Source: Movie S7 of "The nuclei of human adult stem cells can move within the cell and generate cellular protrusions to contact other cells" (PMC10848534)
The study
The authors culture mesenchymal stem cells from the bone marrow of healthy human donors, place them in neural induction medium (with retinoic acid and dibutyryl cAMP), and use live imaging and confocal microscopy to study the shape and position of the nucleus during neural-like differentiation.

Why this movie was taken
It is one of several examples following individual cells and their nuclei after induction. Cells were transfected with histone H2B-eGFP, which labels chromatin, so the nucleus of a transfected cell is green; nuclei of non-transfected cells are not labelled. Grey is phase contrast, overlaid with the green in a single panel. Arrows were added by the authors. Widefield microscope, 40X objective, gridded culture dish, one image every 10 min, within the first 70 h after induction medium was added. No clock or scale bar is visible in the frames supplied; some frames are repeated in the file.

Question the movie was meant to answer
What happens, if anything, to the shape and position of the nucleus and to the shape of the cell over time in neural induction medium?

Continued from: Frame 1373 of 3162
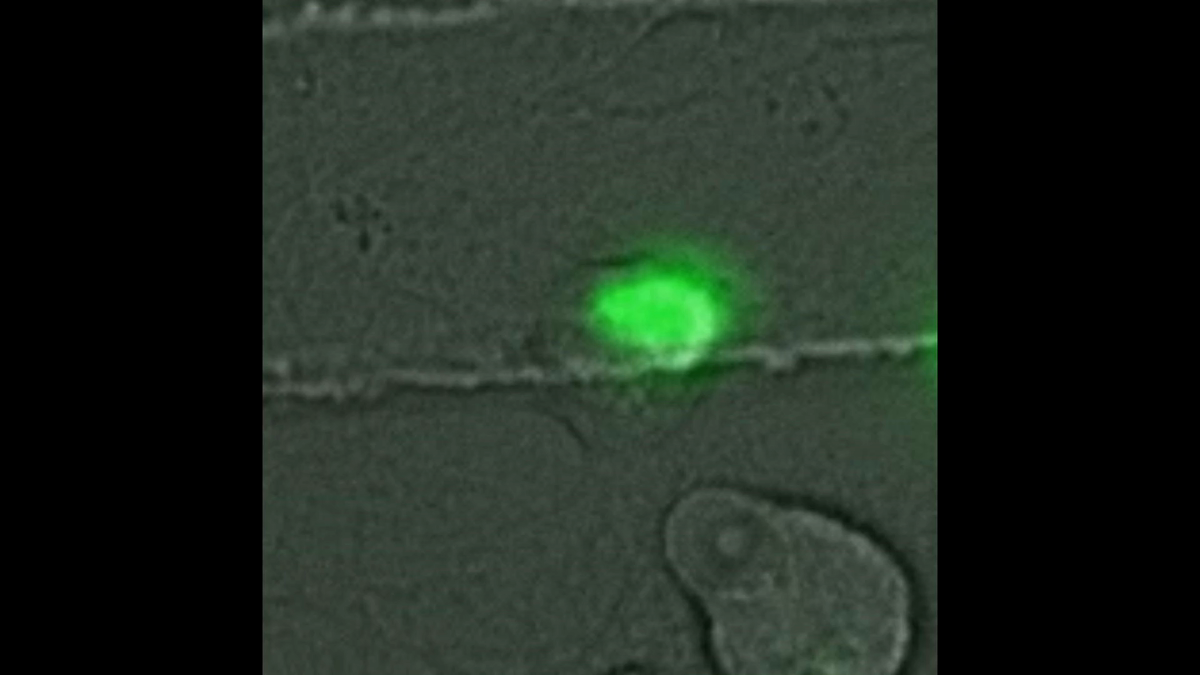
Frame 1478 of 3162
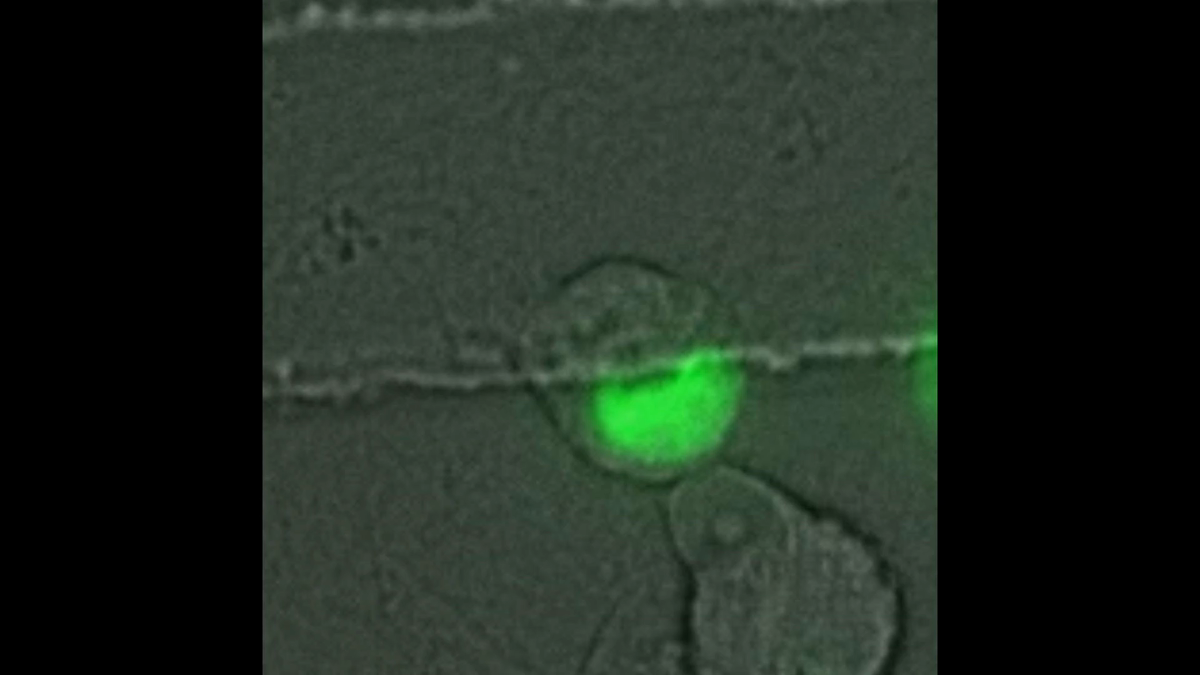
The nucleus is travelling round the inside of a rounded cell, keeping close to the cortex. The cell margin, first glimpsed just before the nucleus moved, now resolves as a closed contour that includes the dark crease, so the cell has retracted into a compact body. The nucleus moves progressively from one side through the adjacent flank to the side facing the neighbour. Its hollow keeps turning toward the granular centre, and it becomes a narrow, bent crescent before broadening again.

This coupled turning suggests that a crowded central region, probably centrosome and organelles, indents the nucleus while dynein on microtubules or cortical actin flow carries it round; none of these is labelled. Earlier work on the same kind of induced cell also describes a nucleus that takes a peripheral position and a kidney shape before moving rapidly around the cell (PMC9712539). Rolling of the whole cell is less likely, because the margin's pointed corner beside the grid line stays put. Chromatin remains in interphase.

The neighbour keeps its nucleus at its tip, which ends up almost touching the marked cell. The marked nucleus was already turning before this approach, so contact is not needed.

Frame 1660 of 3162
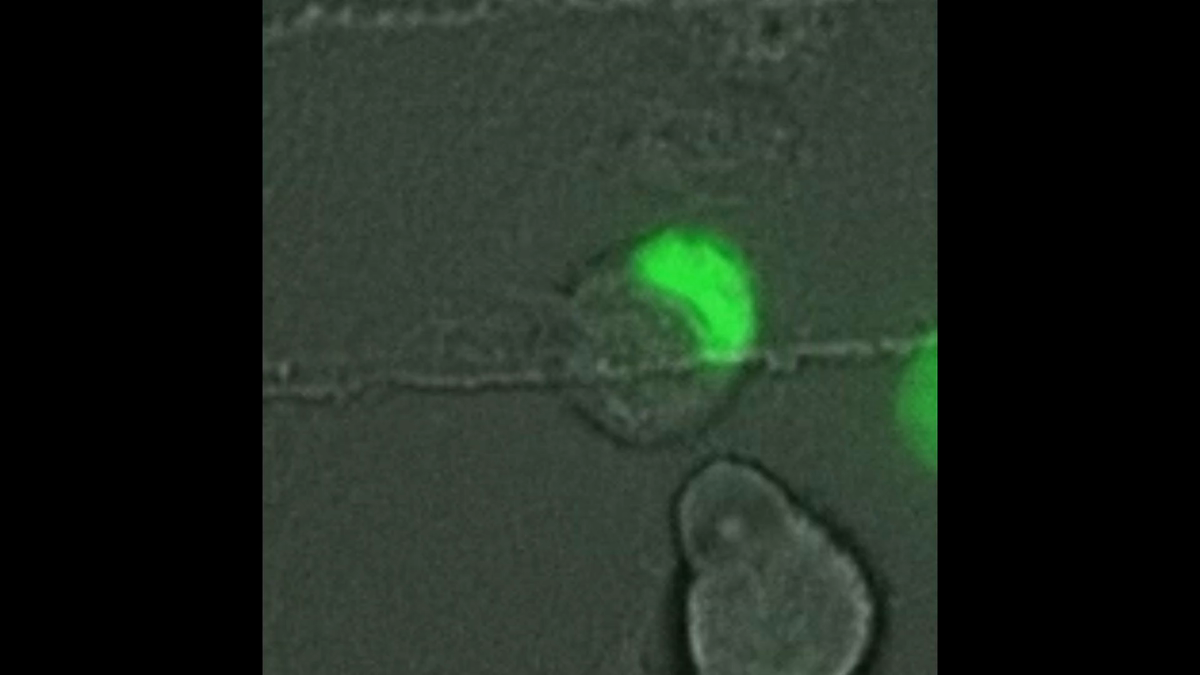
The nucleus reverses and travels back round the inside of the rounded cell, from the side facing the neighbour, along the flank it came from, to nearly the opposite side. It lingers beside the neighbour for almost two hours, then turns steadily through about 100 degrees in the next two. The drive is therefore not locked to one direction. Its hollow turns with it, always facing the granular centre, while its outer edge follows the cortex. The nucleus is a bent crescent, as though wedged between a stiff central mass and the cell edge. Dynein on microtubules from a central centrosome, or cortical actin flow, could drive this orbit if either can switch direction; neither is labelled.

The cell's pointed corner stays in place through most of the journey, supporting movement inside the cell over rolling. It then disappears as the margin rounds up and draws in on that side, probably because an adhesion releases, so rolling could contribute to the last step.

A faint H2B-eGFP rim along the hollow may be a fold. Chromatin remains in interphase. The neighbour keeps its nucleus at its tip behind a clearer waist, and a gap opens between the cells while the nucleus keeps moving, so contact does not sustain the orbit.

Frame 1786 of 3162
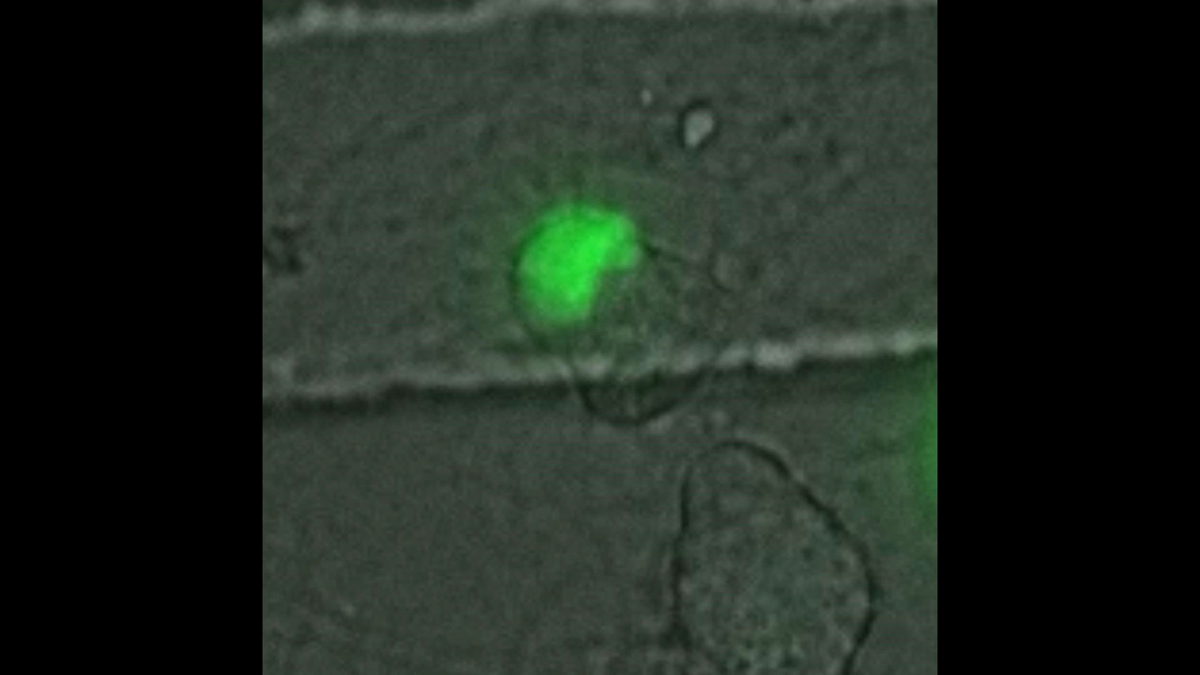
The nucleus resumes its journey around the cell edge and now pushes the cell itself out of round. For most of the interval it stays as a narrow crescent on the side away from the neighbour, barely moving. It then shifts quickly along the cortex to the adjacent flank, and the margin bulges around it. A waist forms between this nuclear bulge and the granular body, giving the marked cell the same general form as the neighbour, whose nucleus has long sat at one tip.

The nucleus broadens as it enters the bulge, trailing a narrow tail that then shortens into a notched kidney shape. This suggests that the cell edge yields there and relieves the squeeze, perhaps through a locally weaker cortex. Its hollow still faces the granules, supporting coupling to a central organelle mass. The cell's far end stays by the grid line, so simple rolling is unlikely. Thin lines leaving the nuclear corner may be margin or retraction fibres. Chromatin remains in interphase; lengthwise H2B-eGFP bands suggest folding.

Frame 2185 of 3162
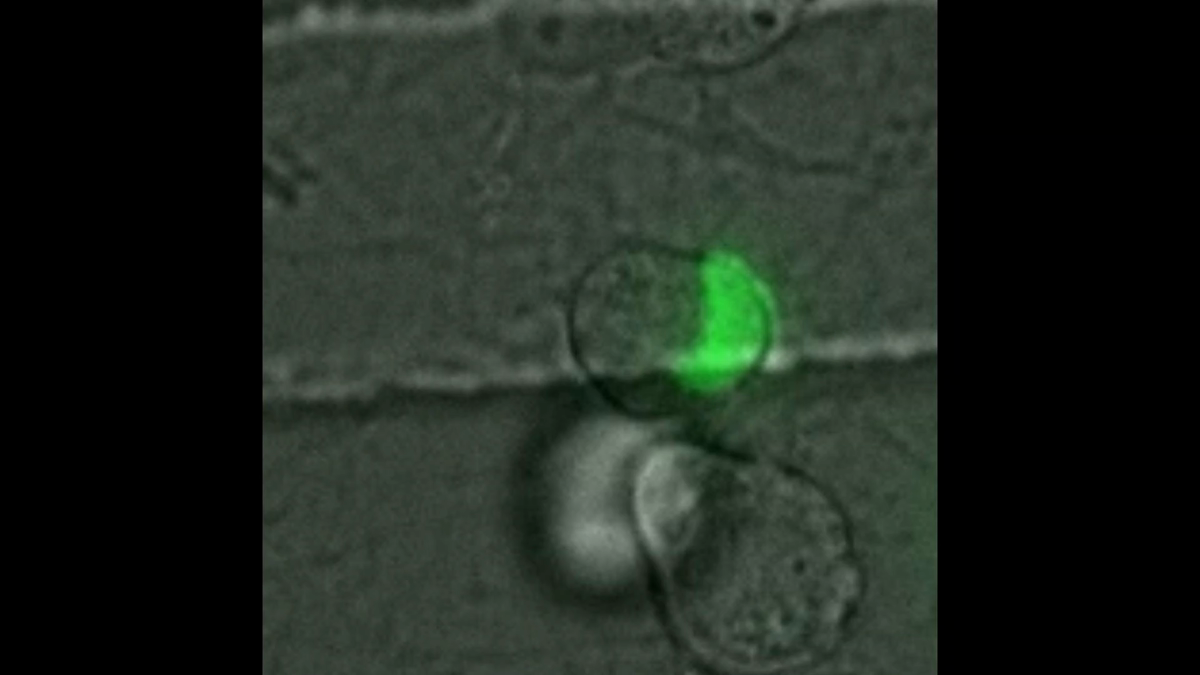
The nucleus resumes its orbit of the rounded cell, going from the flank away from the neighbour, through the side facing it, to nearly opposite its starting place. It first rocks in its bulge and narrows to a crescent, staying near that flank for almost five hours, then covers most of the journey in the next four, bending as it rounds the curve. The earlier bulge disappears. As it reaches the side facing the neighbour, the nucleus broadens inside a new bulge and waist, and this nuclear end presses close against the neighbour's nucleus-bearing tip for about an hour before moving on. Because the bulge reforms where the nucleus goes, my earlier idea of a fixed weak spot in the cortex looks unlikely; a stiff nucleus probably deforms a compliant cell edge. The two nuclear ends could be sensing each other, or may simply meet.

Its inner edge still faces the granules, consistent with dynein on microtubules or cortical flow moving the nucleus around a central organelle mass. With no fixed landmark left on the margin, rolling of a loosely attached cell remains possible.

Interphase chromatin persists, so this is not division. The neighbour's nucleus-bearing tip also swings sideways, suggesting a shared mobility, although an out-of-focus body, probably a floating cell or debris, partly obscures it at the end.

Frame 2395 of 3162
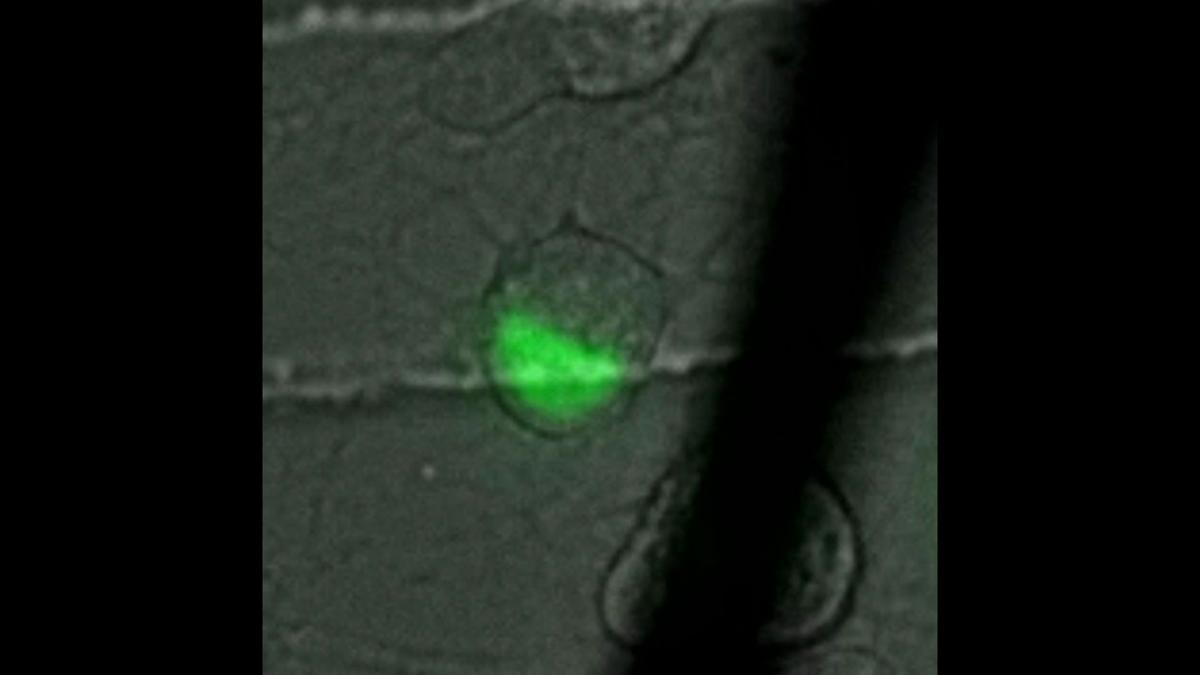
The nucleus goes about three-quarters of the way round the inside of the rounded cell, apparently continuing its earlier direction. It moves quickly along the flank away from the neighbour, pauses, then swings to the side facing it. Such persistence suggests sustained drive rather than random tugging, probably dynein on microtubules or cortical flow, both unlabelled. The hollow side turns to face the granules throughout, so nucleus and central mass stay mechanically coupled. A faint strand on the opposite margin seems to stay put during part of the journey, which favours internal movement, although rolling is not excluded.

The bulge and waist travel with the nucleus at first, then vanish while it is still a crescent. Nuclear stiffness alone therefore does not explain the bulge; changing cortical tension probably contributes. A pointed corner with fine strands now marks the margin opposite the nucleus, probably remaining adhesions.

H2B-eGFP still shows interphase chromatin. The neighbour's nucleus-bearing tip swings away from the marked cell, and another unlabelled cell shows a lobed form, suggesting a shared behaviour.

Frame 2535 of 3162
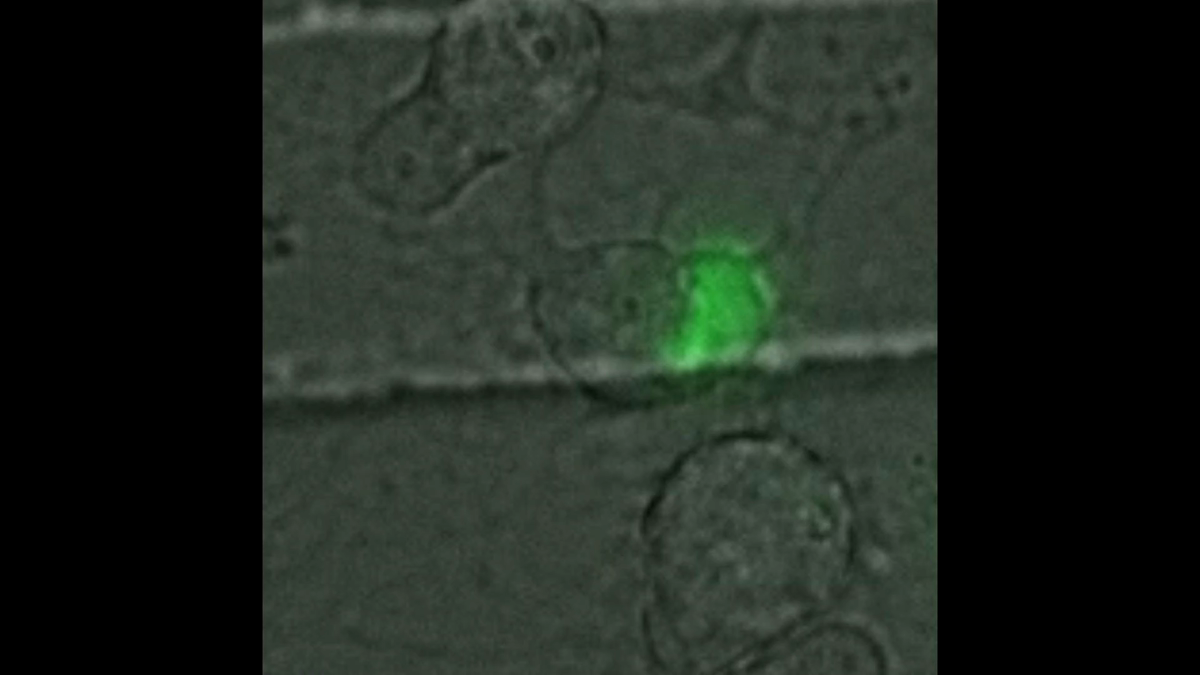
The nucleus resumes its orbit after a pause and again draws the cell out into a two-part form. For more than half the interval it rocks on the side across the grid line, while the margin shifts slightly too, so part of that rocking is probably whole-cell movement. It then moves about a quarter turn along the cortex, bending into a crescent before shortening inside a bulge with a slight waist. It still hollows toward the cell body, consistent with drive from dynein or cortical flow, both unlabelled.

The cell finishes only about 15% longer, with a fainter margin and thin lines running from the end opposite the nucleus. It may be starting to flatten or extend there, though the nuclear bulge and a focus change could account for it.

H2B-eGFP shows interphase chromatin throughout. The neighbour's protruding tip swings further round, away from the marked cell, and keeps its nucleolus-like spot; it only becomes faint as focus shifts at the end, so its loss is not established. The other unlabelled cell shows nucleolus-like spots in both its swinging lobe and its larger part. Its nucleus may be lobed or doubled, forms reported in these induced cells before (PMC9712539), but without a chromatin label this is a guess.

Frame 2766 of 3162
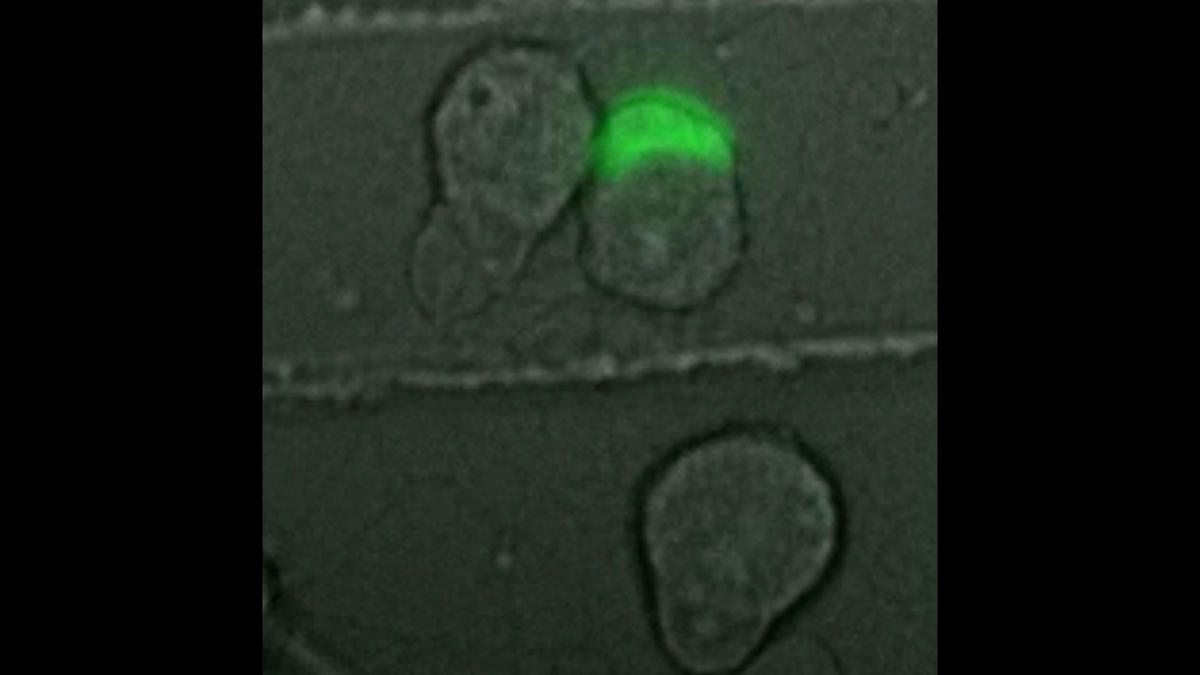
The marked cell now moves as a whole, with its nucleus at the leading pole. The nucleus first rocks slightly as the cell becomes compact again, so the lengthening I read as possible spreading was transient. The nucleus then quickly makes about a quarter turn to the side away from the neighbour, and the cell body follows it off the fixed grid line. Whole-cell displacement therefore accounts for much of this nuclear travel, and rolling could contribute to the turn. A nucleus carried at the front of migrating cells has been reported for this kind of induced cell (PMC9712539).

Movement slows as the cell meets the other unlabelled cell. The nucleus then stays at that pole as a crescent, its hollow facing the granular centre, while the waist smooths away. The bulge thus depends on changing cortical tension as well as nuclear position. Bleb-like, weakly adherent motility could drive this, but actin is unlabelled.

Chromatin remains in interphase. The neighbour keeps its tapered lobe, with a nucleolus-like spot near the end, so its nucleus probably stays there. The other cell still shows nucleolus-like spots in both its parts, which keeps a lobed or doubled nucleus possible.

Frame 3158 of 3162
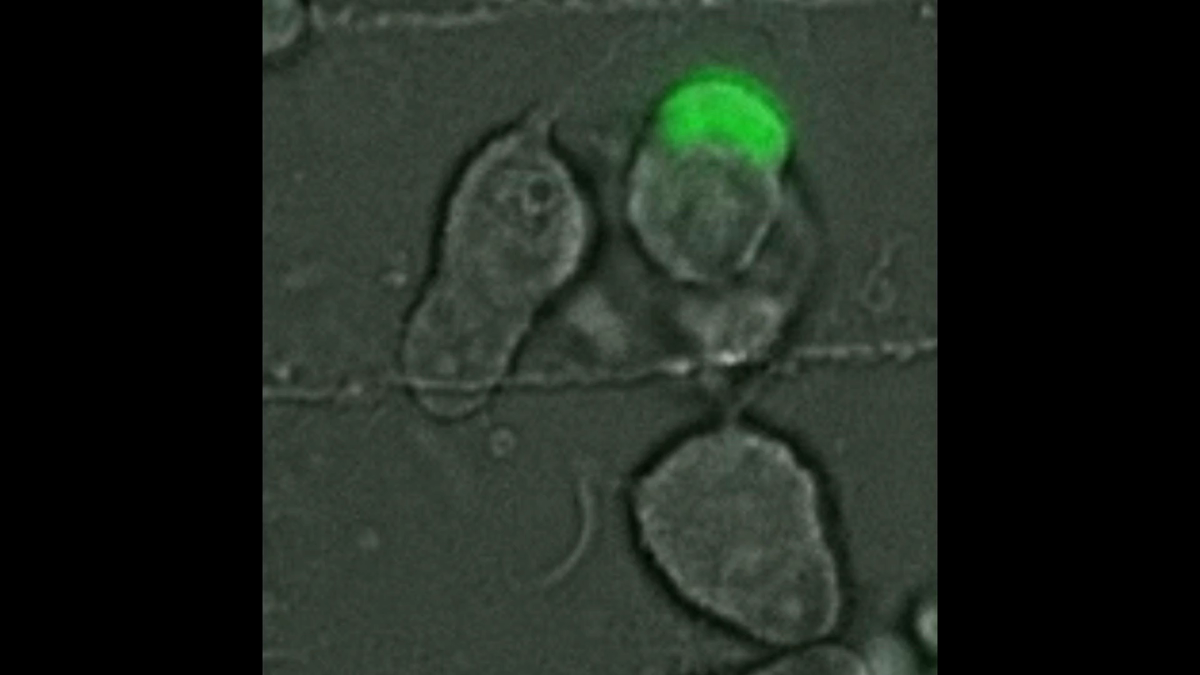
The nucleus now swings back and forth near one pole of the rounded cell instead of continuing its orbit. It lingers at the pole, slides some 55 degrees toward the other unlabelled cell in the sense of its earlier orbit, then swings back and slightly beyond. The cell body tilts with it, so much of this swing is whole-cell rotation. The hollow keeps facing the granules, still consistent with dynein or cortical flow coupled to a central mass, both unlabelled. The marked cell finally separates from its contact, yet its nucleus stays a broad, peripheral crescent in interphase, so contact is not needed to hold it there.

The pale material and curved outline beside the cell may be another cell or debris.

The other cell narrows and grows a short, thin process at one end. A ring-bounded body with a dark nucleolus-like spot is now clear in its larger part, while the lobe keeps a spot of its own, so the cell may have two nuclei or one lobed nucleus. The neighbour also ends with a thin stalk. These could be early neurite-like extensions or retraction fibres; this movie shows no mature neuronal form.

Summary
Each original image is held evenly for about 7.5 file frames, giving 421 images, or 70 h at one image per 10 min. On that scale frame 554 is about 12 h and frame 1478 about 33 h after the movie starts.

The marked stromal cell begins thinly spread, with a large, smooth oval nucleus (frame 1). After a long stationary phase the nucleus shifts (by 267), then collapses unevenly within about two hours to a little over half its projected area (391-470, about 9-10 h), leaving a side lobe that later disappears (by about 721). It rocks with one flattened flank (974-1289) and becomes kidney-shaped (1333). Arcs of cell edge show from about 1160 and a closed contour by 1411 (about 31 h), showing that the cell has rounded. The nucleus then travels round the periphery as a crescent, hollow side toward the granular cytoplasm. It goes one way at first (to 1478), reverses, and then turns about two and a half times in the other direction over some 26 h, with pauses and small backward swings (about 1540-2700). Late in this period the whole cell moves nucleus-first (by 2766), and finally the nucleus swings near one pole (by 3158). H2B-eGFP shows interphase chromatin throughout.

Falling actomyosin tension probably frees the nucleus from flattening, as lower contractility does in other spread cells. Microtubule motors or cortical flow may then move it against a stiff central mass. These mechanisms are inferred, because only chromatin is labelled.

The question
The movie answers this clearly for one cell's nuclear shape and position, less so for mechanism. The nucleus changes from a large flat oval (frame 1) to a compact, lobed form (421-601), a kidney shape (1333) and a crescent (1478, 2185, 3158), and its projected area ends near a third of its start. It also becomes mobile, ending against the cell edge after moving round it in both directions. The cell changes from spread to rounded, sometimes with a nuclear bulge and waist (1786, 2113, 2256). Nuclear compaction comes many hours before a resolved rounded margin, but early margins are too faint to exclude earlier retraction. Neither division nor mature neuronal form appears. In the study's uninduced control movie, a labelled nucleus stays a smooth oval in a spread cell for about 20 h, which supports a role for induction without proving it for this cell. Late whole-cell rotation contributes to nuclear travel; in a companion movie of a similar nucleus, cell projections stay put while the nucleus changes position, which favours movement inside the cell. The sequence of peripheral position, kidney shape and rapid movement round the cell matches earlier work on these induced cells (PMC9712539).

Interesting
First, the nuclear hollow keeps facing the granular centre while the nucleus orbits (1411-3158), and the orbit is persistent yet reversible. A centrosome-Golgi mass may indent and steer it. I am confident of the coupling and the reversal, not of their cause. Labelling centrosome, Golgi and microtubules, then inhibiting dynein or disrupting LINC complexes, would test it; fixed surface beads would separate rolling from internal movement.

Second, the bulge and waist reform at new nuclear positions, yet disappear while the nucleus remains peripheral (1786-2766), and a nuclear end pressed against the neighbour's nucleus-bearing tip for about an hour (2077-2131). Cortical tension may change alongside nuclear pushing, and the contact may or may not matter. I am moderately sure of the first. Live actin and myosin reporters, local cortical stiffness measurements and graded blebbistatin would test it; isolated cells would show whether neighbours steer the nucleus.

Third, the nucleus collapses from one side, forms a lobe and recovers without visible fragmentation (421-721). This may be a temporary lamina deformation or a fold, and could matter if it strains chromatin or ruptures the envelope. I am sure the outline is reversible, unsure of its structure. Confocal lamin A/C and B1 imaging, a leaking nuclear-import reporter and DNA-damage markers would distinguish these.

